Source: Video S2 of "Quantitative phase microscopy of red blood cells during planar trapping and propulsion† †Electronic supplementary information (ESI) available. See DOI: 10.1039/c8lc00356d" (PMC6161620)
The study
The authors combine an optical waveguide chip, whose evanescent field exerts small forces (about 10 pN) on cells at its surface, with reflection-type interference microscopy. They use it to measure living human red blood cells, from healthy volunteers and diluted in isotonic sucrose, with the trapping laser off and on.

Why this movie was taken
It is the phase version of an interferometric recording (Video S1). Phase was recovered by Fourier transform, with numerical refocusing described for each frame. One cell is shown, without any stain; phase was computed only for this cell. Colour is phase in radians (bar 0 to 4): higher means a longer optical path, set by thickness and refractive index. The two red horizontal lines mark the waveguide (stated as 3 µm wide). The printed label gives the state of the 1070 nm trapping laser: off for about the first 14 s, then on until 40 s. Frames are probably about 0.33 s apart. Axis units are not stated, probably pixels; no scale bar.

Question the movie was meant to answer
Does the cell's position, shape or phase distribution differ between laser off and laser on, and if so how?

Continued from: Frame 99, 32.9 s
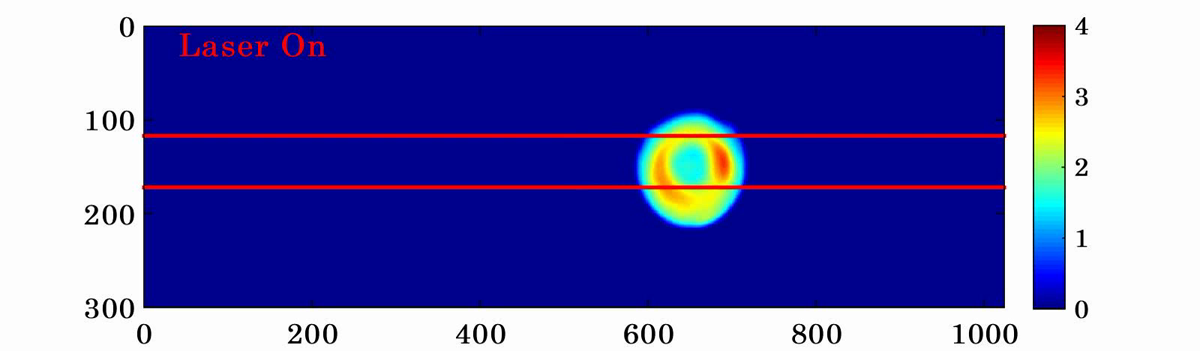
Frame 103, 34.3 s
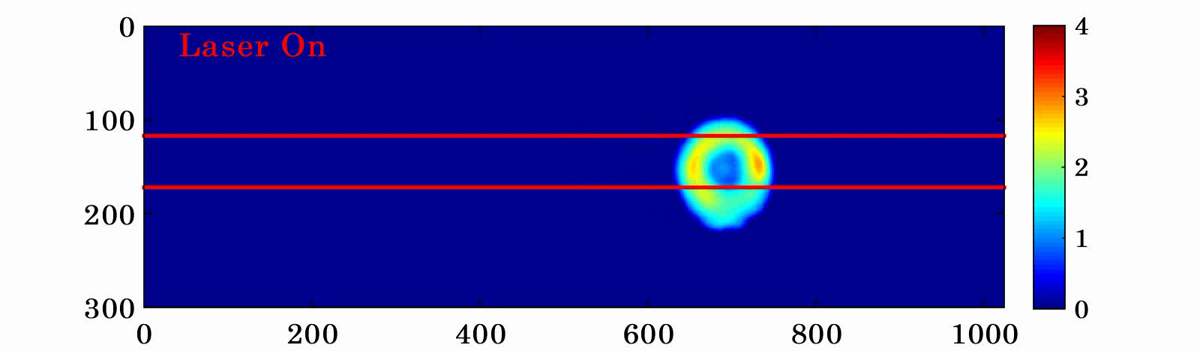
The evanescent field keeps propelling the red cell at a steady 1.6–1.7 µm/s or so, about 2.2 µm in all, while it rides about 0.5–0.7 µm off the guide axis. The companion interferogram shows the cell passing its closest neighbour here, about 5 µm away centre to centre on the off-guide side. Its motion continues evenly, so this near-contact does not visibly slow it yet.

Phase first climbs further, with the leading rim near 3.5 rad, the trailing rim near 3.35 and the dimple 1.75 by 33.6 s. A third of a second later, rims and dimple have all lost about 0.9 rad, and the cell looks some 10% narrower along the guide. An intact cell cannot shed that much haemoglobin, and thinning should spread it. At one fixed focus the interferogram shows neither the climb nor the drop, so both are very probably errors of phase offset or refocusing while the two cells' diffraction rings overlap.

The off-guide rim loses more, about 1.3 rad, and its margin becomes notched around a bump facing the neighbour, partly filling by 34.3 s. Interference from that neighbour explains the notches better than membrane bending. The cell remains a slightly forward-heavy discocyte, as it does at fixed focus.

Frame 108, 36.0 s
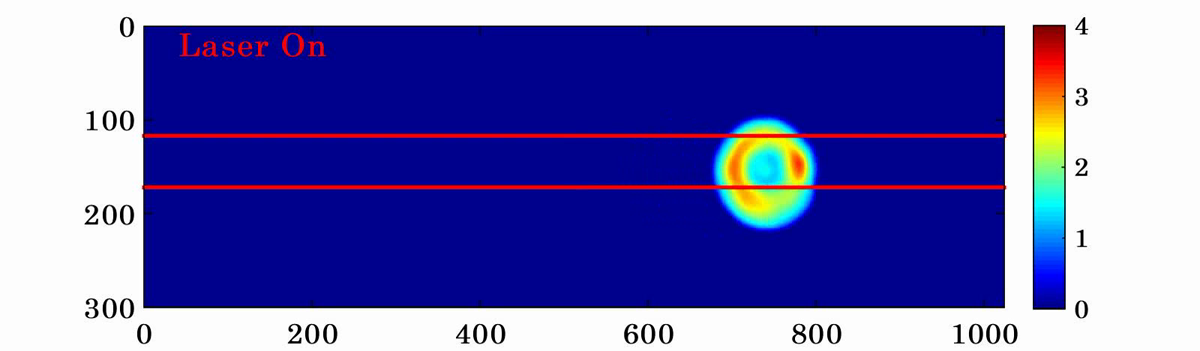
The evanescent field keeps propelling the red cell, about 2.7 µm at an average 1.6 µm/s, but with a brief hesitation. The cell slows to roughly 0.7 µm/s between 35.0 and 35.3 s, then resumes at about 2 µm/s while remaining 0.6–0.7 µm off the guide axis. The companion interferogram shows the same pause, just after the cell has drawn past its neighbour on the off-guide side. Drag between the two cells is a possible cause; a passing surface contact or change in gap height could also raise drag like this.

Phase rises, dips at 35.6 s, then climbs across the cell by 36.0 s: leading rim from about 2.8 to 3.2 rad, trailing crescent from 2.6 to 3.1, dimple from 1.0 to 1.4. At one fixed focus the interferogram gives only a slow, slight rise and no dip, so these shared swings are mostly phase offset or refocusing; haemoglobin cannot come and go this fast. The off-guide margin fills out, flattens at 35.6 s and rounds again at the highest phase. This further favours loss of a thin edge from the measurement over true membrane bending. The cell remains a slightly forward-heavy discocyte.

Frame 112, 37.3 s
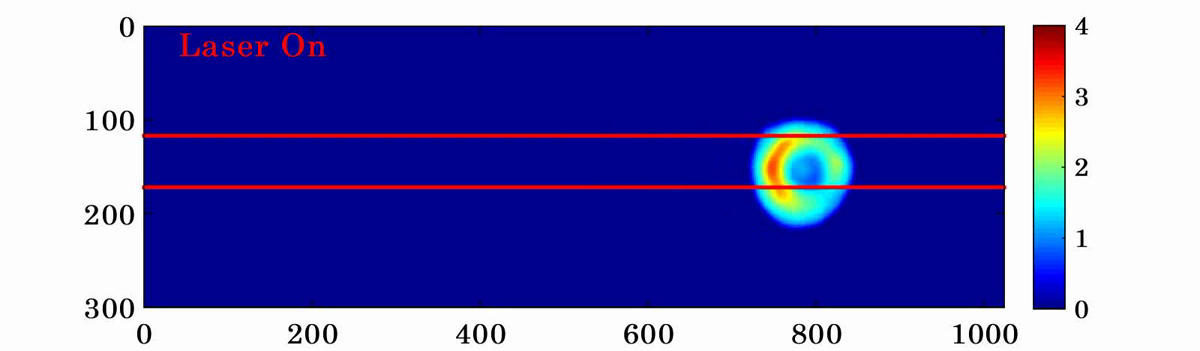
The evanescent field now drives the red cell faster than in any earlier interval, about 2.4–2.6 µm at an average of 1.8–1.9 µm/s. It quickens from roughly 1.2–1.5 to over 2 µm/s after 36.6 s, while staying about 0.6 µm off the guide axis. Less surface drag, perhaps from a slightly wider gap, is a plausible cause, and the cell is also leaving its neighbour behind.

As it accelerates, its asymmetry swings strongly to the rear. The trailing crescent rises from about 3.1 to 3.5 rad by 36.6 s and ends near 3.2, while the leading patch fades from 3.2 to 2.0. A shared phase shift, as seen in the dimple's dip, rise and fall to about 1.1 rad, cannot alone produce this. The companion interferogram shows the same reversal at one fixed focus, mainly as loss from the leading rim, so refocusing is not needed to explain it. Pitching remains the likeliest explanation.

The discocyte is again rear-heavy, as with the laser off, which argues against haemoglobin being driven lastingly forward. Its rim, however, stands only about 1.7 rad above the dimple against about 2.7 then, so it has not returned to its laser-off form.

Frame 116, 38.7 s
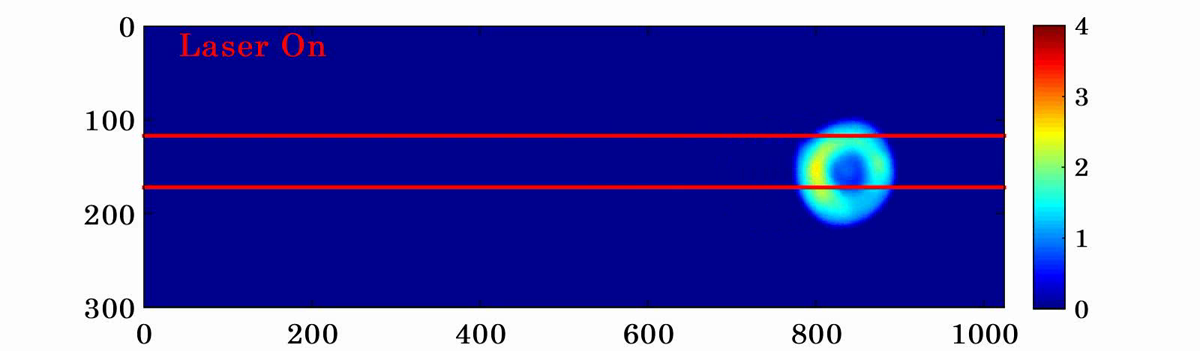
The evanescent field keeps propelling the red cell at a slightly faster pace than last interval, about 2.8 µm at an average near 2.1 µm/s. The motion stays uneven, peaking near 2.5 µm/s just before 38.0 s and otherwise close to 2. The cell remains about 0.6–0.7 µm off the guide axis, so a varying gap, surface friction or guided power still explains the speed better than sideways position.

Its rear-heavy bias is easing. The trailing crescent holds near 3.1 rad until 37.6 s, then declines to about 2.5, while the leading patch brightens briefly and ends near 1.7. The dimple falls from about 1.1 to 0.85 rad. A shared loss of about 0.3 rad is probably offset or refocusing; at one fixed focus the companion interferogram loses far less in the dimple and leading rim. The trailing rim's extra loss suggests the disc is pitching back toward level, much as at 22.9 s.

The trailing margin beyond the far guide edge straightens from 38.0 s, perhaps from tilt or a thin edge dropping out of the measurement. Overall size falls only a few percent, and the cell remains a discocyte.

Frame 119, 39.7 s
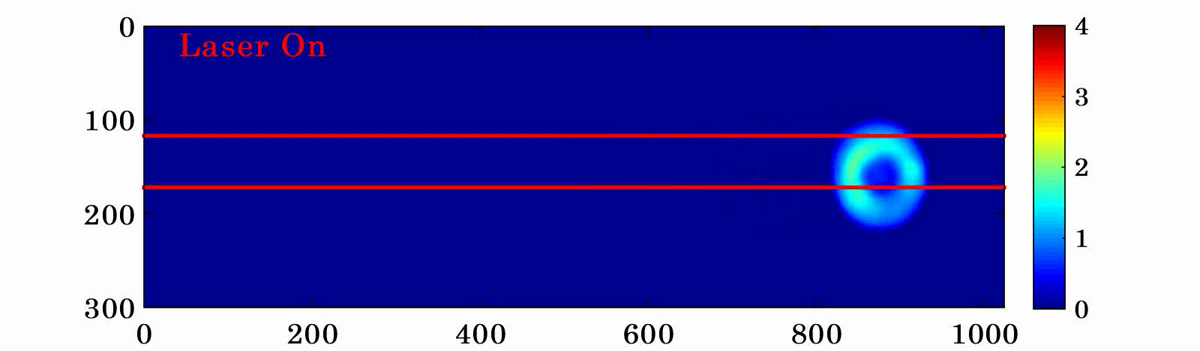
The evanescent field still drives the red cell as fast as in any interval, about 2.2 µm in one second, slowing from roughly 2.4 to 1.8 µm/s toward the end. Meanwhile the cell slips from about 0.7 to 0.8–0.9 µm off the guide axis, continuing an outward creep from about 0.35 µm at 28 s. Lateral capture is therefore loose, and a thinner drag layer beneath the cell cannot be the cause; a wider gap or less surface friction remains plausible.

Phase falls across the cell, mostly by 39.0 s: the trailing crescent from about 2.5 to 1.7 rad, the leading rim from 1.7 to 1.4, the dimple from 0.85 to 0.6. The companion interferogram read at one fixed focus gives a smaller fall, so offset or refocusing probably contributes. True flattening should have filled the dimple.

While the laser is on, the robust response is capture and propulsion. The cell remains a slightly rear-heavy discocyte. Its rim now stands only about 1.1 rad above the dimple, against about 2.7 with the laser off, and the fixed-focus reading agrees. The phase profile has thus changed lastingly, but whether light deformed the cell or its refractive contrast fell is not shown.

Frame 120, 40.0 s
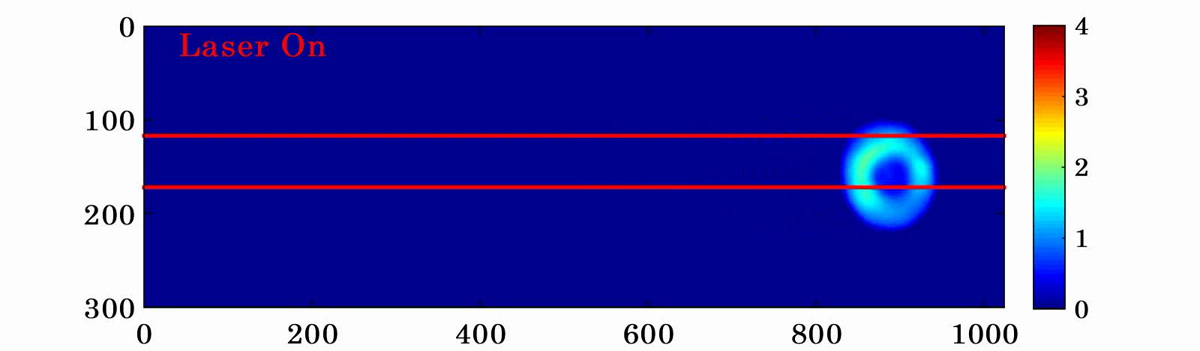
The evanescent field is still propelling the red cell as the recording ends: it advances another 0.6 µm or so in a third of a second, about 1.8 µm/s. It keeps the reduced pace of the last interval's end and stays 0.8–0.9 µm off the guide axis. Its form does not measurably change. The trailing crescent stays near 1.7 rad, the leading rim about 1.4 and the dimple 0.6, so the fall in phase has stopped but not reversed.

Over the whole movie, the cell only jittered with the laser off, then was pulled toward the guide and carried about 41 µm along it with the laser on. Neighbouring cells off the guide, seen in the companion interferogram, moved at most about 4 µm in that time, so the guide and not bulk flow drove it. The light clearly changed its position. Its thick side swung between front and rear, probably from changing tilt, and it stayed a discocyte throughout. Its rim-to-dimple phase difference fell by more than half after the laser came on and did not recover; mild flattening, falling refractive contrast and measurement error remain possible. One cell, with no second laser-off period, cannot separate them.

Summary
A red cell's haemoglobin makes it optically denser than the sucrose around it, so an evanescent field can pull it toward the guide and push it along. Its spectrin-backed membrane, with spare area, bends under tiny forces. With the laser off (0–12 s), the discocyte only jittered by fractions of a micrometre while straddling a guide edge. Around 13–14 s it jumped about 1 µm toward the axis and began moving along the guide. It came closest to the axis, about 0.2 µm, near 21 s. It then travelled at mostly 1–2.5 µm/s, covering about 41 µm by 40 s, balancing optical push against viscous and surface drag. Neighbouring cells off the guide, visible in the companion interferogram, moved at most about 4 µm. From about 28 s it crept outward to 0.8–0.9 µm, yet its fastest motion came after 36.6 s. Its thicker side swung between rear and front, probably through tilting. The large phase rise and drop at 32–34 s occurred as it passed a neighbour about 5 µm away and is absent from the interferogram read at one fixed focus, so it was not a change in the cell. It stayed a discocyte throughout.

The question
The movie answers clearly for position and partly for shape and phase. Jitter at 0–12 s gives way to capture and sustained propulsion (14–40 s). The outline is several to 10% or more broader at 18.5 and 26.6 s than at 0.0 s, but near its starting size by 40.0 s. The rim-to-dimple difference falls from nearly 3 rad at 0.0 s to about 1.5–2 rad through most of the run and about 1.1 rad at 40.0 s; a uniform offset cannot cause that. From 13 to 20 s the rim thins, the dimple fills and the outline widens; at fixed focus, summed phase stays nearly constant. This suggests levelling or mild flattening. Later, rim and dimple fall together, which flattening cannot explain. One cell and no second laser-off period leave the cause open.

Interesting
First, the thick side reverses repeatedly: forward by 18.5 s, rearward by 21.2 s, forward again by 31.6 s and strongly rearward by 37.3 s. The disc may rock, or haemoglobin may shift beneath the membrane. I am confident of the reversals, which the fixed-focus reading repeats, but unsure of the cause. Tomographic phase imaging, and comparison with glutaraldehyde-stiffened cells, would separate these.

Second, speed does not follow centring: the cell is fastest while 0.6–0.9 µm off axis. Gap height or adhesion may control drag. I am moderately sure; local variation in guided light could also contribute. Reflection interference or TIRF measurement of the gap, on passivated and untreated surfaces with the guided mode mapped, would test it.

Third, phase across the cell ends far lower than it began. The fixed-focus reading repeats this, with summed phase falling by roughly 40%, mostly between 21 and 31 s, so refocusing alone cannot explain it. A neighbour off the guide also loses phase after the laser comes on, which hints at a shared cause such as heating or measurement scale. Haemoglobin can leave red cells within seconds once large pores open, at little change in volume (PMC5571175), but nothing here shows pores; confidence in any biological loss is low. Summed phase from several cells, with fixed-focus beads, haemoglobin absorption and repeated off-on-off cycles, would decide.

